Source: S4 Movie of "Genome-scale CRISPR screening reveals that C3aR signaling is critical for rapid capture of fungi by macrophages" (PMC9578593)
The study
The authors look for host genes that affect how mouse macrophages interact with the fungal pathogen Histoplasma capsulatum (Hc), and test what the complement C3a receptor (C3aR), a G-protein coupled receptor, does in that interaction.

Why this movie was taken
It is part of a live-imaging comparison of J774A.1 mouse macrophage-like cells cultured with Hc yeast, with a C3aR antagonist or vehicle (DMSO). This is the antagonist condition (10 µM SB290157, added 5 min before the yeast), in medium with 10% FBS at 37°C and 5% CO2. Yeast were added at 5 per macrophage and spun briefly. The cells express Lifeact-mEGFP (F-actin) and the yeast express mCherry, but this file is the DIC channel only, so no fluorescence is shown; S3 Movie is the matching green and red merge. Single panel, 20X objective. One frame every 90 s; the printed clock runs from 0.0 to 60.0 min (the methods state 45 min). Scale bar 20 µm.

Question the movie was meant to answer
With the C3aR antagonist present, how do the macrophage edge and nearby yeast behave over time, and do they interact?

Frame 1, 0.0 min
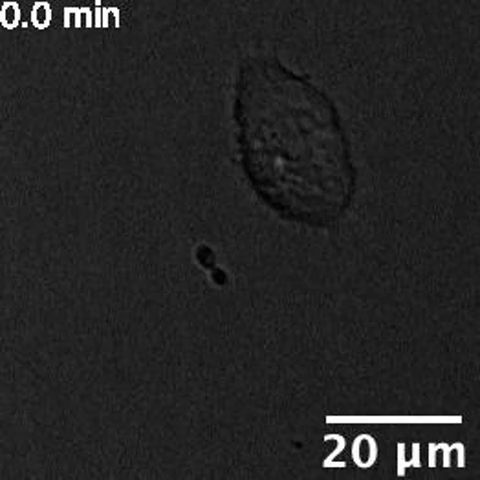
A macrophage and a budding Histoplasma yeast share the dish here without touching, so any capture will depend on the macrophage reaching out or moving. Macrophages normally crawl and ruffle by polymerising actin beneath the plasma membrane, and they engulf yeast once surface receptors, including β2 integrins such as CR3, bind the fungal wall. Serum adds a second layer: in other work, complement activated on a fungal surface deposits C3b and releases the small fragment C3a, which can diffuse to C3aR, a G-protein-coupled receptor able to drive actin remodelling and directed movement. SB290157 should block that step, although it has reported off-target and agonist activity [PMC7859635]. The test is whether this cell still extends its edge toward nearby yeast.

At the start the macrophage is spread and elongated, roughly 25 by 16 µm, with a granular, vesicle-filled cytoplasm. Its margin is mostly smooth, with slight irregularities along the yeast-facing flank and no obvious broad protrusion toward the target. The yeast is two joined bodies of about 3 µm, probably mother and bud, lying roughly 9 µm from the nearest macrophage edge. DIC shows shape but not F-actin, and a single frame cannot tell whether the edge is quiet or actively ruffling.

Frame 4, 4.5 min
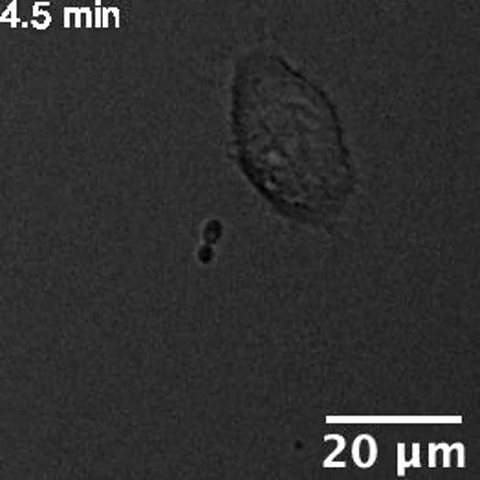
The gap to the macrophage narrows because the yeast shifts, not because the macrophage advances. Histoplasma yeast have no motility machinery, so thermal jostling or medium flow is probably turning a loosely settled pair. It swings sharply by 1.5 min, holds at 3.0 min, then swings again by 4.5 min, with the smaller body staying nearly in place over the last two steps, as if weakly anchored there. Almost all of the approach comes with the first swing: the nearest gap falls from about 9 µm to between 5 and 6 µm by 1.5 min and is still about 6 µm at 4.5 min, without contact. The first note was therefore too strict: passive drift can also bring the partners together.

The macrophage is active but not advancing on the yeast. Its yeast-facing flank stays put, with short, fine projections, while the pole beyond that flank loses its sharp dark margin and becomes a thin, low-contrast skirt. The cell does not spread as this happens, so local thinning or small ruffles fit better than an advancing lamella, and focus could contribute. Granules rearrange inside, fitting ongoing vesicle traffic. So C3aR antagonism has not frozen the cell, but without the vehicle control, the lack of advance cannot be assigned to the drug.

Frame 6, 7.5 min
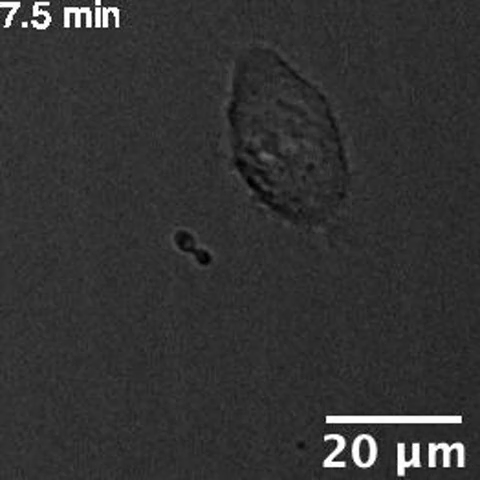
The yeast pair is still tumbling passively, so its earlier approach was reversible drift rather than capture. By 6.0 min the larger body swings closer, to about 5 µm from the macrophage, then by 7.5 min it swings past its starting angle and away, reopening the gap to roughly 10 µm. The smaller body moves only about a micrometre throughout, which strengthens the idea of a weak pivot on the dish. With no visible bridge between the cells, a macrophage tether is an unlikely cause, though DIC could miss a very thin filament.

The macrophage keeps remodelling without advancing on the yeast. The pole beyond its yeast-facing flank shows a smooth skirt with fine spikes at 6.0 min, then a frayed, less distinct edge at 7.5 min, probably actin-driven ruffling or partial retraction. Dark ridges become clearer just inside the yeast-facing flank; these could be membrane folds or elongated vesicles. Basal edge dynamics therefore persist with the antagonist, but show no sustained bias toward this target.

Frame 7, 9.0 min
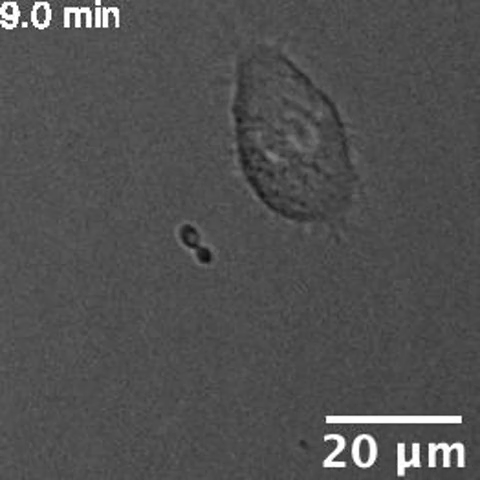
The macrophage is still remodelling its edge without directing that activity at the yeast. Its far flank moves out by roughly half a micrometre, only regaining the position it held at 6.0 min, so this is edge flutter rather than net growth. Fine spikes fringe the far flank and the frayed pole. They could be filopodia pushed out by actin or retraction fibres left as membrane withdraws, and DIC cannot separate the two.

Inside, the dark ridges near the yeast-facing flank look replaced by finer granules and a pale ring stands out near the centre. The whole field brightens by more than half at this step, which changes apparent contrast everywhere, so these internal changes cannot be read securely as folds or vesicles rearranging. The pale ring may be part of the nucleus or a vacuole. Nothing here suggests a building phagocytic structure.

The yeast pair rotates only about 10° around its smaller body, leaving the gap near 10 µm. Contact has not occurred, so the cell's phagocytic ability remains untested here.

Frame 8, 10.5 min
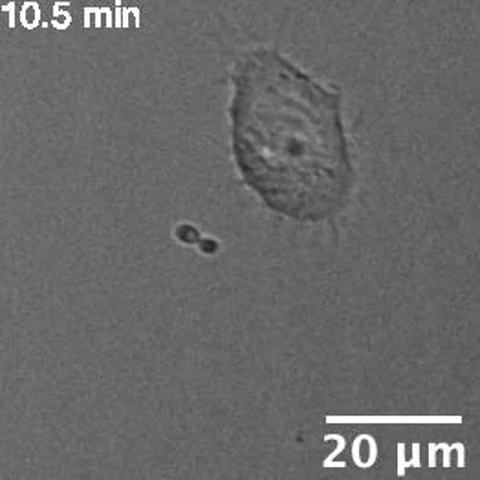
The macrophage is putting its clearest new protrusion on the flank facing away from the yeast. The smooth bow there becomes an angular corner with a folded lip, about 2 µm beyond the former margin, while the membrane just past it straightens. This is probably a local actin-driven ruffle, with cortical tension pulling the edge taut beside it. The yeast-facing flank does not advance, so the remodelling is still not directed at this target.

Inside, roughly parallel ridges now cross the cell body, possibly dorsal folds or aligned organelles. A dark spot about 2 µm wide replaces the pale central ring; it could be a nucleolus or a vacuole, but a focus shift would explain the reversal and it is not evidence of an ingested yeast.

The yeast pair rotates about 25°, leaving a gap of about 9 µm. This time the smaller body swings while the larger stays nearly still, so my earlier idea of a fixed pivot at the smaller body was wrong.

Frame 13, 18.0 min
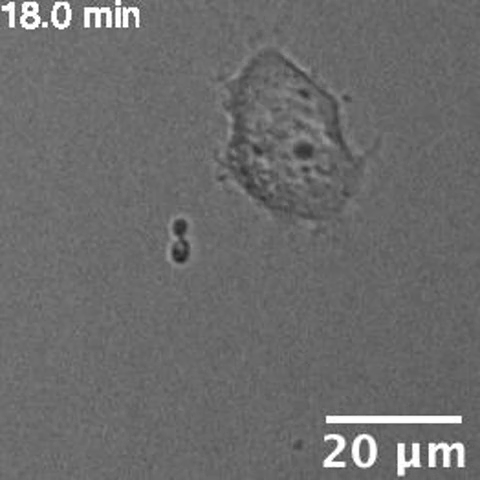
The macrophage is now sending short-lived protrusions from several parts of its margin, including the yeast-facing side, but none reaches the yeast. The angular corner on the far flank has smoothed by 12.0 min, as expected of a transient ruffle. At 15.0 min a curved projection about 3 µm long emerges from the yeast-facing flank. It has mostly withdrawn by 16.5 min, when a small looped fold appears nearer the pole away from the yeast. By 18.0 min, short tufts frame an indented stretch of that flank, while a thin fin extends from the opposite side. Local actin assembly and retraction probably drive this, sampling the surroundings without one dominant front.

The dark central spot persists throughout, so my focus-shift explanation is weaker; a nucleolus or long-lived vacuole fits better.

The yeast pair swings about 65° in each of the last two intervals with no visible tether, which fits passive tumbling. These swings turn the smaller body toward the macrophage and bring it from about 10 µm to about 7 µm away, but receptor engagement and uptake remain untested.

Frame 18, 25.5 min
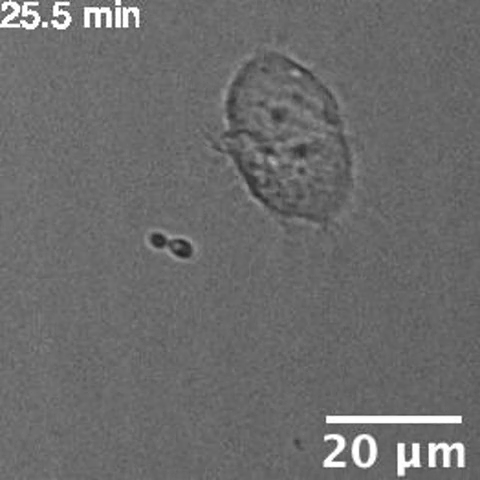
The macrophage shifts from scattered probing to one more persistent ruffling site on its yeast-side flank, yet still makes no contact. It first withdraws the opposite-side fin and most of the tufts, leaving a smoother margin by 21.0 min. A new tuft then appears midway along the yeast-side flank at 22.5 min, and the same region still carries a forked projection about 3–4 µm long at 25.5 min. A fold now runs from its base into the cell body, so this is probably a ruffle folding back over the dorsal surface, driven by local actin assembly. It points outward rather than at the yeast.

The central dark spot fades and a second appears beyond the fold, making a single stable nucleolus less certain; vacuoles or focus could contribute.

The yeast now pivots about its larger body, swinging roughly 65° in the last step and widening the gap from about 9 to nearly 11 µm. That fits passive motion of a weakly stuck pair, not attraction or capture.

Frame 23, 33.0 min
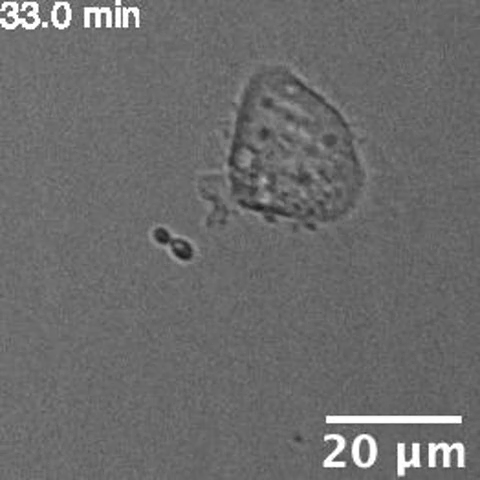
The macrophage escalates from small ruffles to large ones, and its ruffling moves from the mid-flank, where a rounded ruffle still sits at 27.0 min, to the pole nearer the yeast. Tufts emerge at that pole by 28.5 min, grow into sheets and straight spikes up to about 10 µm long at 30.0 min, then collapse to stubs within 90 s. That speed fits actin assembly without stable adhesion. Pale, round vesicles about 2 µm wide then stand out near this pole at 31.5 min; they may be macropinosomes sealed from folding ruffles, since no yeast has been taken up.

By 33.0 min the cell is wedge-shaped, its opposite pole narrowed and drawn in about 2 µm, its base broadened. A lacy ruffle from the yeast-side corner ends about 4 µm from the yeast, the closest approach yet. This weakens my "no bias" reading, but one ruffle does not show chemotaxis. The antagonist clearly permits vigorous ruffling. The yeast keeps swinging about its larger body, untouched.

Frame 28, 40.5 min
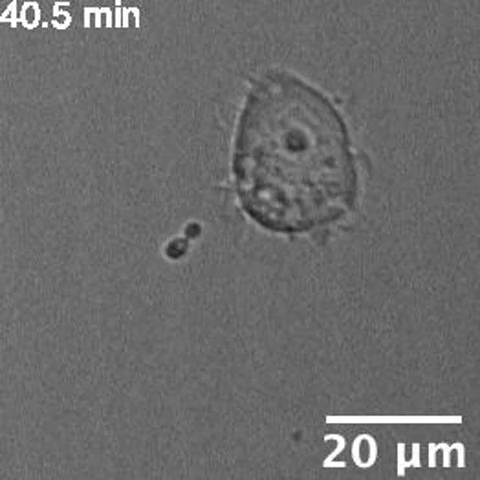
The macrophage cycles through another burst of ruffling, probing on the yeast side as well as away from it, without capturing the yeast. The lacy yeast-side ruffle is gone by 34.5 min, and a thin looped sheet rises farther along the base. By 36.0 min the yeast-side corner juts out, carrying two pale vesicles and fronted by a faint curved sheet. That corner pulls back within 90 s, while the largest forked ruffle, roughly 7 µm long, extends from the corner away from the yeast. At 39.0 min, as that ruffle shrinks, the yeast-side flank puts out a thin spike about 5 µm long, its tip roughly 4 µm short of the smaller yeast body. Both have gone by 40.5 min, leaving a rounder margin still fringed with short spikes. Neither approach becomes a sustained advance.

Pale vesicles of about 2–3 µm line the yeast-side margin as ruffles come and go, strengthening the macropinosome reading, though no closure is resolved. The sharp dark spot with a pale surround is probably a nucleolus in the nucleus; a vacuole remains possible.

The yeast swings its smaller body from the far side to face the macrophage, still about 5–6 µm away at 40.5 min, pivoting around its larger body.

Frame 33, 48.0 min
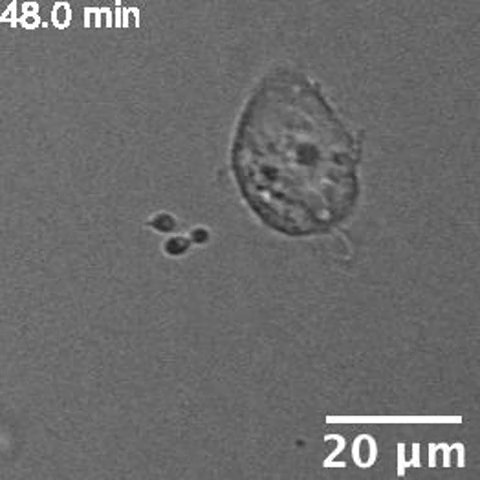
The macrophage makes its first probable touch on the yeast, but does not hold it. At 42.0 min a thin, curved process about 6 µm long reaches from the yeast-side corner to the smaller body, with no resolvable gap. The matching Lifeact movie of this cell shows that the process is rich in F-actin and ends within about half a micrometre of the yeast; overlap in projection remains possible. It is gone 90 s later, withdrawn to an actin-rich knob at the same corner, and the yeast is neither pulled in nor enveloped. Receptors may not have bound firmly enough to start a phagocytic cup, but the brief encounter cannot show whether the antagonist is responsible.

The larger ruffles then form at the corner away from the yeast, where a forked sheet becomes a long curved one by 45.0 min, collapses, and is replaced by a narrow loop. A second, smaller process points toward the yeast at 46.5 min but stops about 4 µm short. Pale vesicles swell along the base, then shrink or disperse, consistent with macropinosome processing.

After 43.5 min the pair nearly stops swinging, about 7 µm from the cell; firmer sticking to the dish is likelier than an unseen tether. Another yeast with a pointed tip, probably drifting in, sits beside it by 48.0 min.

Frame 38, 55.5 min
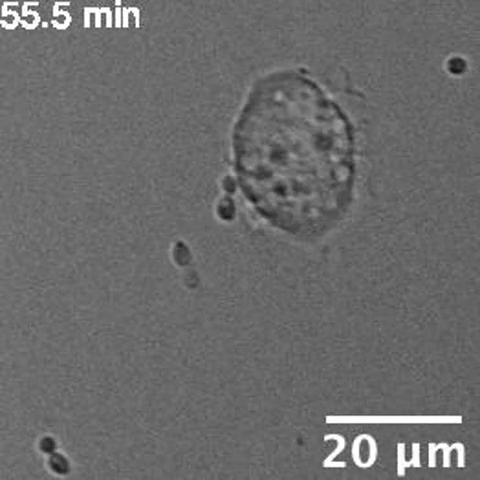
The macrophage gains its first lasting contact with the yeast, mainly because the yeast comes to it. The pair shifts about 4 µm by 51.0 min, with its larger body blurring as if lifted off the dish, so I was wrong that it had stuck firmly. It then moves about 2 µm per frame until the smaller body meets the macrophage flank at 54.0 min, and it remains there at 55.5 min. The macrophage corner beside it juts briefly at 52.5 min, then draws back.

A retracting filopodium too thin for DIC could have reeled the yeast in, but other yeast drift by similar distances. Once at the edge, the pair stays with the flank, suggesting adhesion, possibly through receptors such as CR3. A looped ruffle below it at 52.5 min is soon lost, and small folds lie beside the pair at 55.5 min, but no phagocytic cup is resolved.

Late contact with the antagonist present means binding is not abolished; uptake remains undecided.

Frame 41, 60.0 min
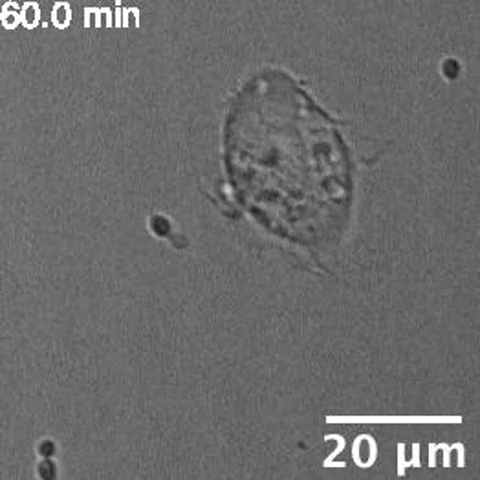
The macrophage keeps hold of the yeast and begins to wrap it in actin-backed membrane. The pair still touches the flank at 57.0 min, though its bodies look paler. By 58.5 min its outline is lost among fine spikes and dark, curved folds at the contact site, and by 60.0 min a dark fold and a bright spot sit there. DIC alone could suggest that the yeast had left. The matching Lifeact and mCherry movie of this same cell shows otherwise: both bodies remain at the flank at 58.5 min, the smaller one overlain by F-actin, and at 60.0 min one body lies at the contact site inside an almost complete F-actin ring. The folds are therefore probably the lips of a phagocytic cup, which in other work forms when receptors such as CR3 and Dectin-1 bind fungal wall [PMC4488469]. Which receptors act here is not shown. The second body is not seen at 60.0 min and may lie above or below the first, so complete internalisation is not established.

The dark-and-pale pair remaining outside is the neighbour that had swung close. The cell also elongates from its rounder 57.0 min form, and a pointed, actin-rich process about 5 µm long extends from its base by 60.0 min. Enclosure starts within about 6 min of contact, so the antagonist has not abolished capture here, though one cell cannot establish a drug effect.

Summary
Macrophages probe their surroundings with actin-driven ruffles and filopodia, and can engulf yeast once receptors such as CR3 bind the wall. Complement fragment C3a may help direct that probing through C3aR, which SB290157 should block.

Here the macrophage stayed nearly in place but kept remodelling. It began with a mostly smooth margin (0–9 min), then formed short-lived protrusions on several sides (10.5–27 min). Larger sheets and spikes followed from 28.5 min, some collapsing within 90 s, while pale vesicles, possibly macropinosomes, appeared near the ruffling edge. The budding yeast swung and drifted, probably passively, mostly 5–11 µm away.

A thin, actin-rich process probably touched the yeast at 42.0 min and was gone 90 s later. The yeast then drifted in between 49.5 and 54.0 min and stayed against the flank. By 58.5 min its DIC outline was lost among spikes and folds, but the matching fluorescence movie of this cell shows the yeast still there, and at 60.0 min one yeast body lies within an almost complete F-actin ring. Capture therefore begins, late.

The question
With the antagonist present, this macrophage ruffles vigorously but briefly and on several sides, without sustained advance toward the yeast. Yeast-side protrusions at 15.0, 25.5, 33.0, 39.0 and 46.5 min retract or shift elsewhere. Interaction consists of a probable touch at 42.0 min, flank contact from 54.0 min that the yeast's drift seems largely to produce, and enclosure by actin between 57.0 and 60.0 min.

In the companion vehicle movies, one cell instead closes a gap of about 22 µm to 4 µm by 7.5 min behind a broad actin-rich front, and holds the yeast by 10.5 min. That contrast fits weaker directed reaching with the antagonist rather than an inability to engulf. It remains one cell per condition, with different starting shapes and distances. SB290157 also has other activities: it was an antagonist in primary human macrophages, but an agonist at human C3aR in transfected cells and a partial agonist at C5aR2 [PMC7859635]. DIC alone hides the capture, and even with fluorescence complete internalisation is not shown by 60.0 min.

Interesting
First, pale vesicles about 2–3 µm wide appear near ruffling margins from 31.5 min, then shrink or disperse. Several exclude Lifeact, as fluid-filled vacuoles would. They could be macropinosomes, suggesting that membrane closure still works in this cell. I am moderately confident; fluorescent dextran uptake, with and without EIPA, would test this.

Second, ruffling grows markedly after about 28 min, before any visible contact. Soluble yeast products, serum factors, drug agonism or imaging stress could cause it, or it could be chance in one cell. The increase is clear, its cause unknown. Yeast-free, vehicle and C3aR-deficient controls, with Lifeact measured over many cells, would separate these.

Third, the cell spends most of an hour near a yeast without reaching it for long, yet actin surrounds a yeast body about 6 min after drift brings them together. The antagonist may spare binding and engulfment while weakening the search. Confidence is low to moderate from one cell. Placing yeast against the edge with optical tweezers, with and without the antagonist and in C3aR-deficient cells, and timing cup formation with three-dimensional Lifeact and an outside-only yeast stain, would test this.

